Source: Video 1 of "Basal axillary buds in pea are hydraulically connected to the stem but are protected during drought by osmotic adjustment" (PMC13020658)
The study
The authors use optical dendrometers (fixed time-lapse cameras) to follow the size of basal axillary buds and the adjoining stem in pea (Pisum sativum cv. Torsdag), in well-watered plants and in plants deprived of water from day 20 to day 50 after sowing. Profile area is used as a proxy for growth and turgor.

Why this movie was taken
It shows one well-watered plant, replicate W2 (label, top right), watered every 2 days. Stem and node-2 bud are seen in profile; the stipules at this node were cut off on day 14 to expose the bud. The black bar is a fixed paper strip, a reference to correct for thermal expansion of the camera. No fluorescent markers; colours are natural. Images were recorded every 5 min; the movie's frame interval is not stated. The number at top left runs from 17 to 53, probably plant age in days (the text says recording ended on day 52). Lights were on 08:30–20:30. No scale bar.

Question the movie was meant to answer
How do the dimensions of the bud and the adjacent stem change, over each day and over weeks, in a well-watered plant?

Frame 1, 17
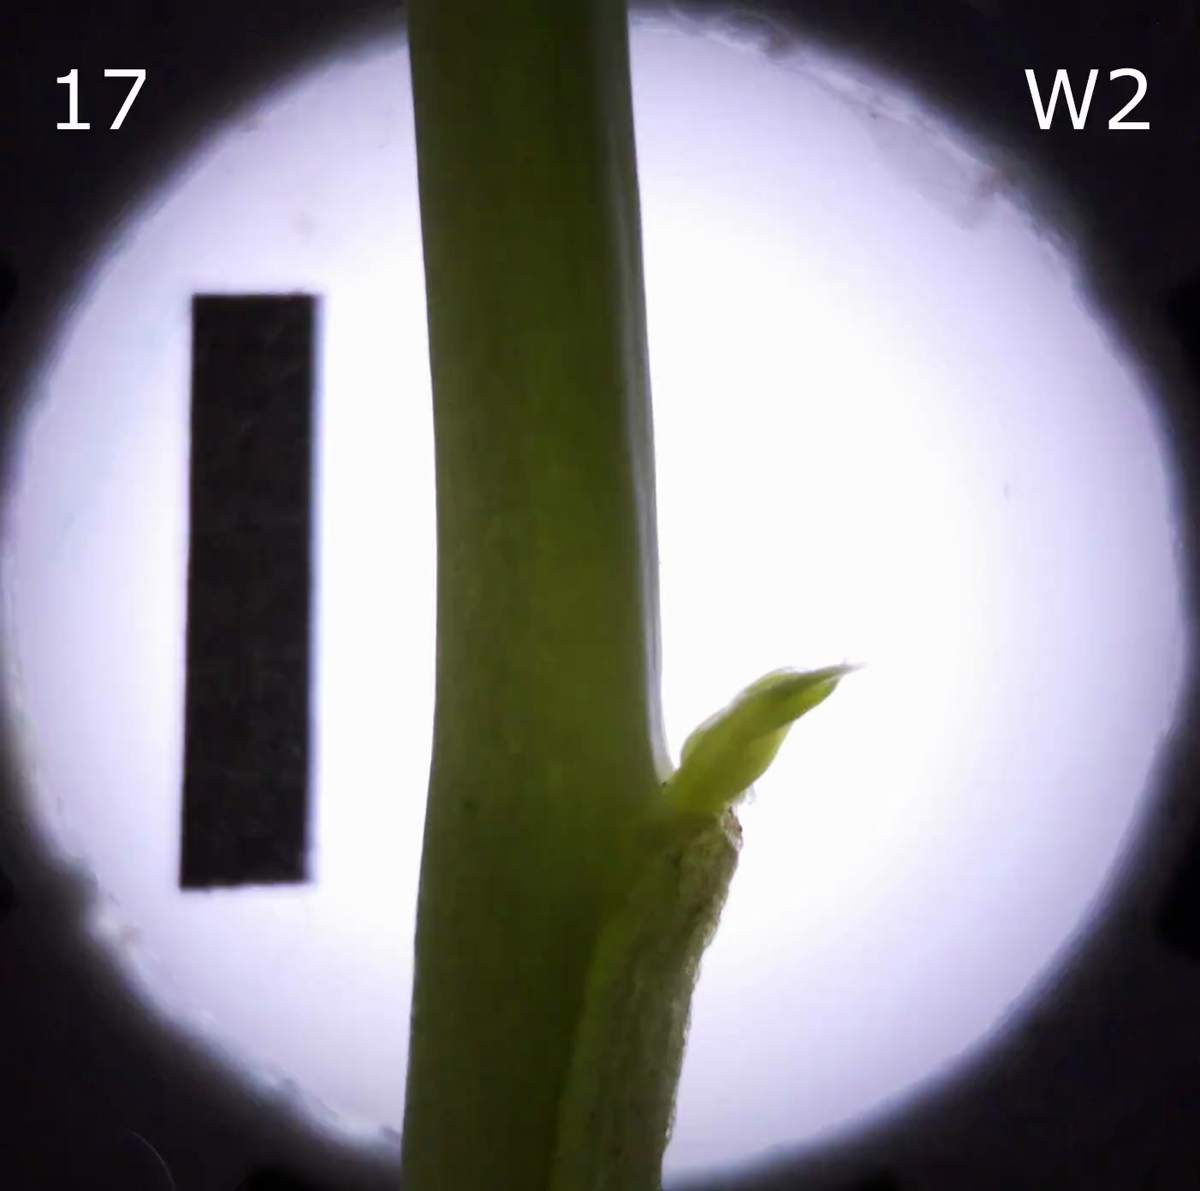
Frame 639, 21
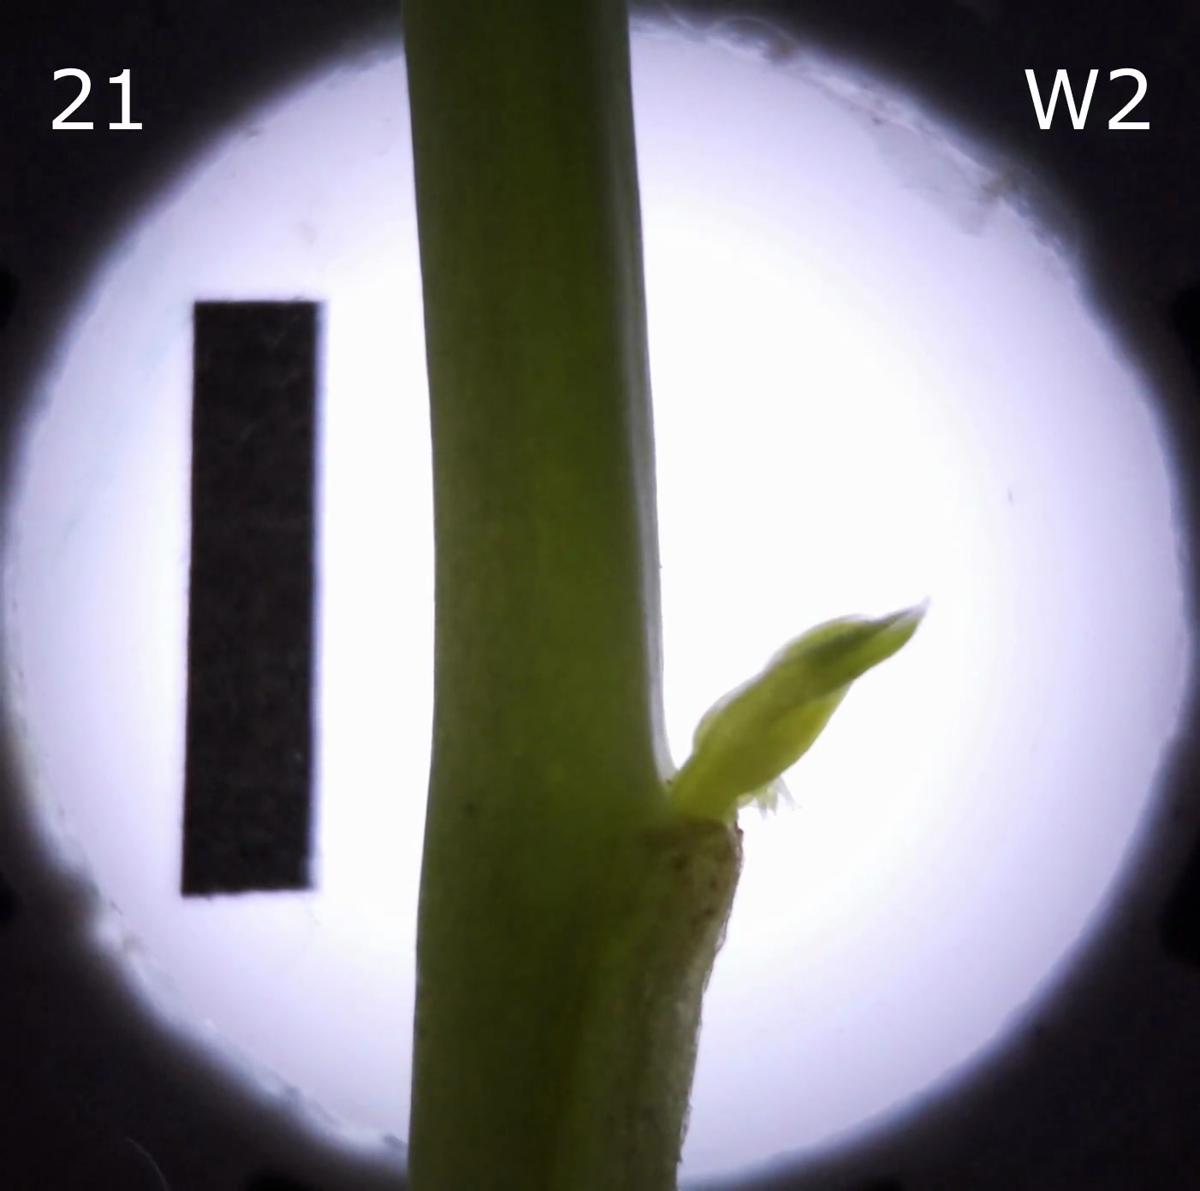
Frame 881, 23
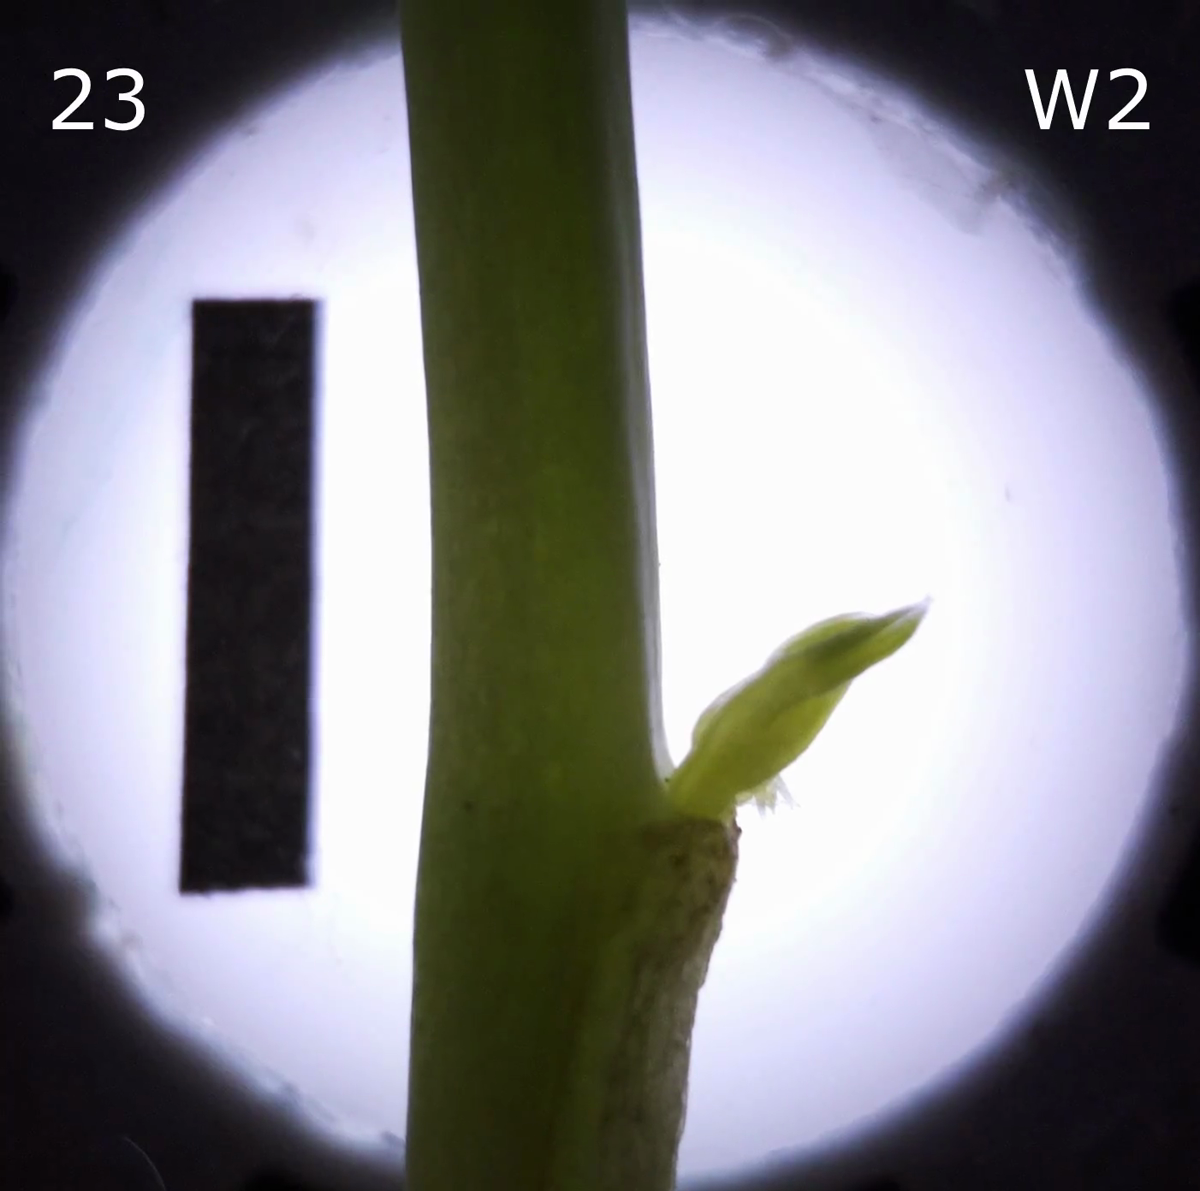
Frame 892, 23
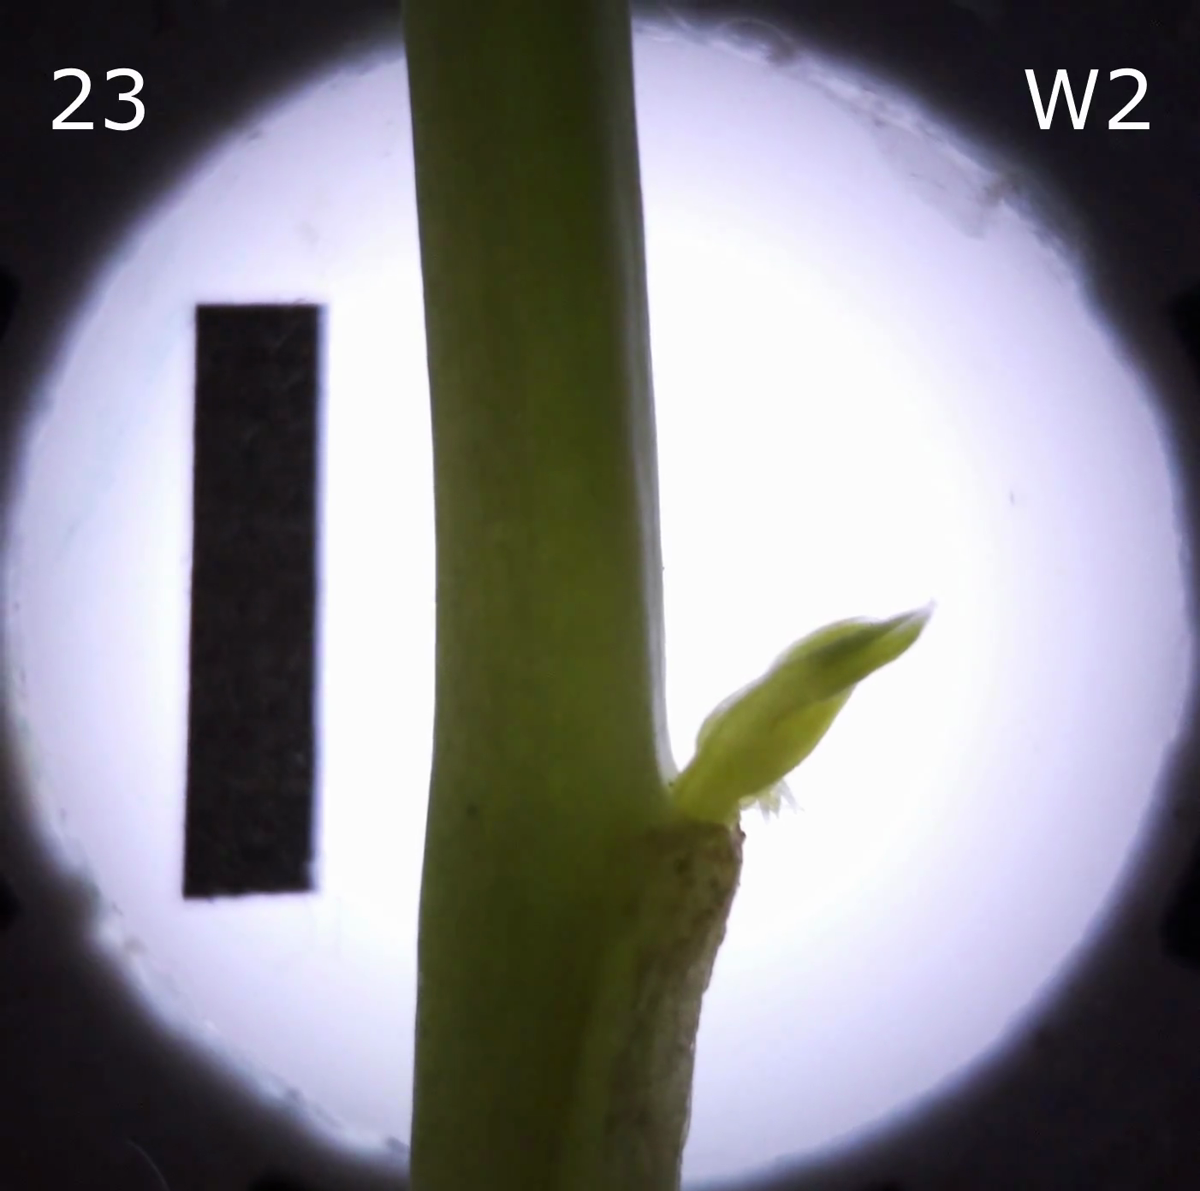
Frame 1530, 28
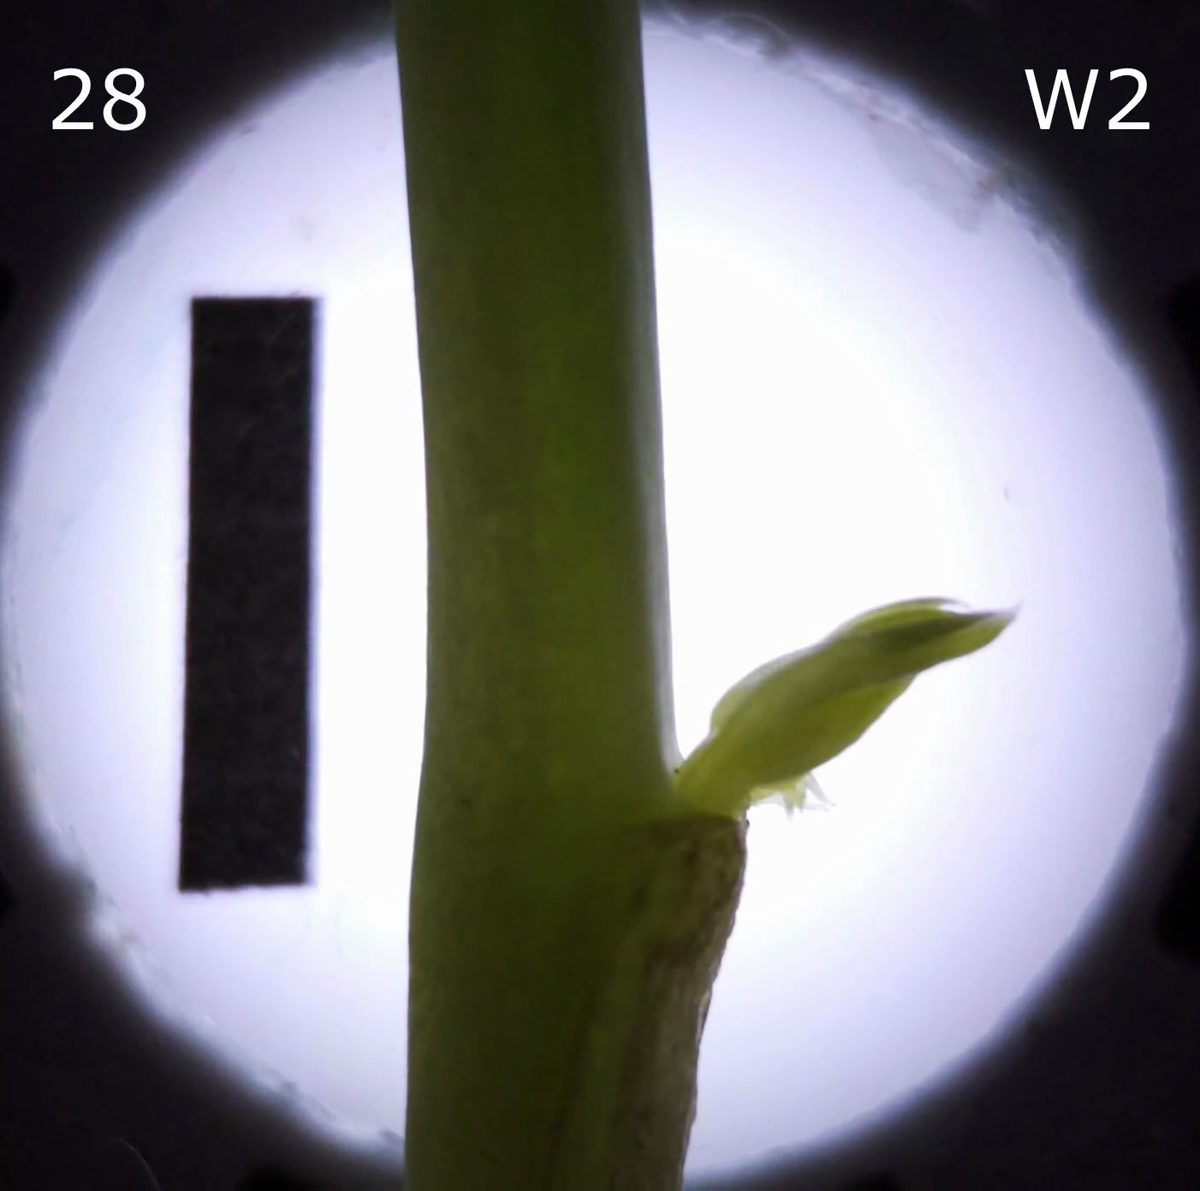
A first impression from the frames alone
Paused bud enlarges in one large early burst and a smaller second step, with flat days between. Seen: the bud is short with a level tip at frame 1. By frame 145 it is much longer and points upward, then it changes little to frame 1015 apart from a small step late on day 20 (notes). Siblings also stepped on about day 17 (notes), which suggests a shared trigger. Inference: besides watering, candidates are the stipule removal three days earlier, which exposed the bud to light, and the imaging backlight or handling at set-up. Any of these could give transient wall yielding without full release from inhibition. Part of the gain is the bud straightening.

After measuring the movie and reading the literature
Pea side bud grows in sudden steps
A resting pea side bud grew by about 60% in area within a day, paused for nearly three days and then took a smaller step; the authors already plot these steps and say that cutting away the leaf-like flaps around a bud makes it grow, although some buds treated the same way did not.

What started the growth is untested: no movie keeps the stipules, changes the cutting date or dims the backlight. That the W2 bud grows in steps is clear. I outlined it in every ninth frame, locked the outline to the node and measured profile area and midline length. Area rose 60% and midline length 32% between frames 1 and 145, fastest around frame 91. The bud gained about 3% up to frame 487, then took a second step of 11% over frames 496-541. Later days were not wholly flat: it gained 8% from frame 577 to 1009. Straightening supplied none of the gain that I could measure, since straight-line and midline length rose together. Bar, node and stem hardly changed, and other thresholds agreed.

The first burst is seen in 4 of 4 well-watered movies opened (W1 43%, W2 59%, W3 116%, W4 115%) and in 0 of 2 droughted-cohort movies, D1 and D4, before their water was withdrawn. W1 to W3 were already growing at the first frame; W4 began near frame 91. In Fig. 1b, read by eye, 4 of 4 plotted W buds and 0 of 5 D buds gained 45% or more.

Stipule removal is the best-supported trigger, because the authors report immediate bud growth of up to 20% in 18 h after it. But these bursts are larger, last longer and speed up late, and D1 and D4 did nothing. I therefore hold this explanation at 45%. Spontaneous growth, handling, backlight or a difference between cohorts remain open. Watering fits poorly: W2's steps are about three days apart, and unwatered D1 stepped with W3 and W4 at frames 1036-1090, though I have no watering log. Dating is uncertain by two days, since Fig. 1 marks rehydration at 48.2 but the text and movie label at 50.

The steps are plotted in Fig. 1b and called sporadic in the text, so the finding is already in the paper. Fig. S1 could not be opened, and Figs 2-4 were not viewed. Beyond the paper there is only a lead: 19 of 25 step peaks in six plants fall 5-12.5 h after dawn. Six do not, three buds grew through the first night, the peaks share about 12 days, and daily swelling was not subtracted. Among other papers opened, Cao et al. (PMC10231355) is nearest: it times pea node-2 release after decapitation, without such stepping in the passages read.

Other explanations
Spontaneous sporadic growth unrelated to cutting, about 25%: for, later steps recur in W1-W4 and D1; against, four first bursts peak within 18 frames (about 3 h) of each other. || Backlight, installation or handling, or a bench/cohort difference between W and D, about 23%: for, 4/4 W against 0/2 D movies (Fisher p=0.067); by eye in Fig. 1b, 4/4 W against 0/5 D at >=45% (p=0.008, cut-off chosen afterwards, W5 unseen); against, D plants were also imaged and cut; cannot be separated here. || Watering pulse as the main cause, about 5%: for, W plants were watered every 2 d; against, W2 steps are 423 frames (3.1 d) apart, and D1, unwatered since day 20, stepped at frames 1054-1090 with W3 and W4; actual watering times unknown. || Straightening, camera motion, thermal artefact, or reversible daily swelling, <2% together: arc and chord rise alike, node and bar are stable, and D1/D4 swing by only a few percent and return.

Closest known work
PMC13020658 (opened; source, nearest): same buds and steps plotted, sporadic growth named, excision-induced growth stated. Left as new: only the untested timing pattern and the W/D difference before drought. PMC10231355 (opened, passages; Cao et al. 2023): pea node-2 buds, early release separated from later sustained growth, bud length by hourly time-lapse; triggers are decapitation, hormones and sugar, not stipule cutting; no time-of-day stepping in the passages read. PMC10400159 (opened, passages only): its reference list cites Stafstrom 1993 on pea bud 'growth cycles'; that work was not found or opened, so an older precedent for stepping is possible. PMC6813921 and PMC4844300 (abstracts only): reviews of light and bud outgrowth; not tested here.

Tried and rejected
Straightening as the source of gain (arc and chord rise together). Watering as a shared trigger (3-day spacing; an unwatered plant steps with watered ones). A 7-day or twice-weekly handling rhythm, suggested by frames 91, 514, 1054 and 1486: not sustained after frame 1600, when steps become near-daily in D4. The first long segmentation run returned nothing and was replaced by a check. After frame 1600 W1 and W4 registration drifted by 10-25 px, so their late sizes are not relied on, though their late peak times are among the 25. Not run: subtraction of daily swelling from the timing test, and a test that treats days or plants as the unit.

